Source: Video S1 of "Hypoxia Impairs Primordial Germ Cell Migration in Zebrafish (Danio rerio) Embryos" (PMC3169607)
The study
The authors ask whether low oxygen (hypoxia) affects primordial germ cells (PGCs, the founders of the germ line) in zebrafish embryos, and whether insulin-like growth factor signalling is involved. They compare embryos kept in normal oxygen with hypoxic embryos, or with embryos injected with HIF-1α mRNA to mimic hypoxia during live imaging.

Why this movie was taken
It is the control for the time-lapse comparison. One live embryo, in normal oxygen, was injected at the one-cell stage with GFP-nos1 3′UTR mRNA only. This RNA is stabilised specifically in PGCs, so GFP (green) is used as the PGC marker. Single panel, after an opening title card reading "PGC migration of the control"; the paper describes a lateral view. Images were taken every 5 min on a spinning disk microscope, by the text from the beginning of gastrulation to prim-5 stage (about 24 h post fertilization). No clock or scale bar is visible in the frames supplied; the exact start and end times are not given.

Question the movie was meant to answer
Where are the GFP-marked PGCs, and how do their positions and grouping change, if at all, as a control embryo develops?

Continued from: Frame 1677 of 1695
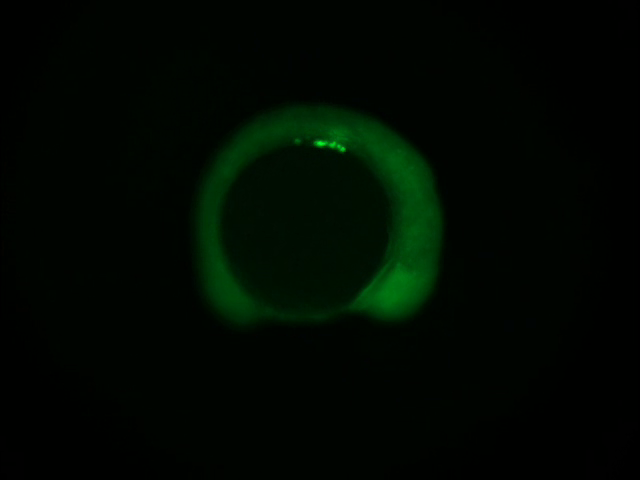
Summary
PGCs keep the reporter RNA while somatic cells mostly clear it, so GFP-rich PGCs stand out over residual somatic GFP. In other work, PGCs steer individually toward somatic Cxcl12a while growing tissues carry them. The clip holds about 70 distinct images, each shown for 22 to 23 frames, so at one image per 5 min it spans only about 5.8 h, far less than gastrulation onset to prim-5.

A title card fills the movie until about frame 117. At 121 the embryo appears, probably near the end of gastrulation, with a main PGC group, a straggler and a fainter set over the lateral yolk. From 145 to 549 the PGCs swap neighbours and move dorsally toward the trunk, away from the thick head end, and the straggler catches up. By 909 both sets lie along the trunk-yolk border. From 1133 to 1677 the main group lines up as a row and shifts one to two cell diameters tailward, while head and tailbud take shape. Unequal paths suggest active migration; convergence, embryo rolling and axis elongation supply much of the shared motion.

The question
Partly answered. The PGCs begin as a scattered group with an outlier and a second, fainter set over the yolk flank (121, 301). They end as a compact row beside the mid-trunk, with one clear faint spot just tailward (1677). Frames 301 to 549 best show the gathering, 549 to 909 arrival at the trunk border, and 1361 to 1677 the tailward shift.

The clip does not show arrival at the gonad region: at 1677 there is no yolk extension or free tail, so prim-5 is not reached. In other work PGCs lie dorsal to the anterior end of the yolk extension at 24 h (PMC4038371). One view cannot count all PGCs or separate crawling from tissue transport, and a single control cannot show an effect of hypoxia or IGF. In the companion hypoxia clip an arrowed group stays far tailward of the main PGCs; no such distant group is visible here, but that compares one embryo with one.

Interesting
The straggler travels farther than the main group and joins it, closing most of the gap late (about 436 to 526). This could mean that PGCs correct their position individually. My confidence is low to moderate, because the view of the trunk changes in the same images. Tracking PGCs against labelled somatic nuclei, with and without Cxcr4b, would test it.

The fainter set follows a similar dorsal route yet stays separate. Its three spots become one clear spot: the outer two draw together and overlap (976 to 1021), and the third fades after about 1450. It could derive from a different founding cluster or lie at another depth. The hazy patch within the trunk is visible from 909 and drifts tailward with the row, so it may be PGCs on the opposite flank. My confidence is low. Photoconverting single clusters and taking full-depth stacks from both sides would test origin and loss.

Somatic GFP stays visible to the end, strongest around the head at 1677. Stable early protein and thick tissue are likely reasons, but slower RNA clearance is possible. My confidence is low to moderate. Measuring reporter RNA by in situ hybridisation, alongside a destabilised GFP and a mutated miR-430 site, would separate these.

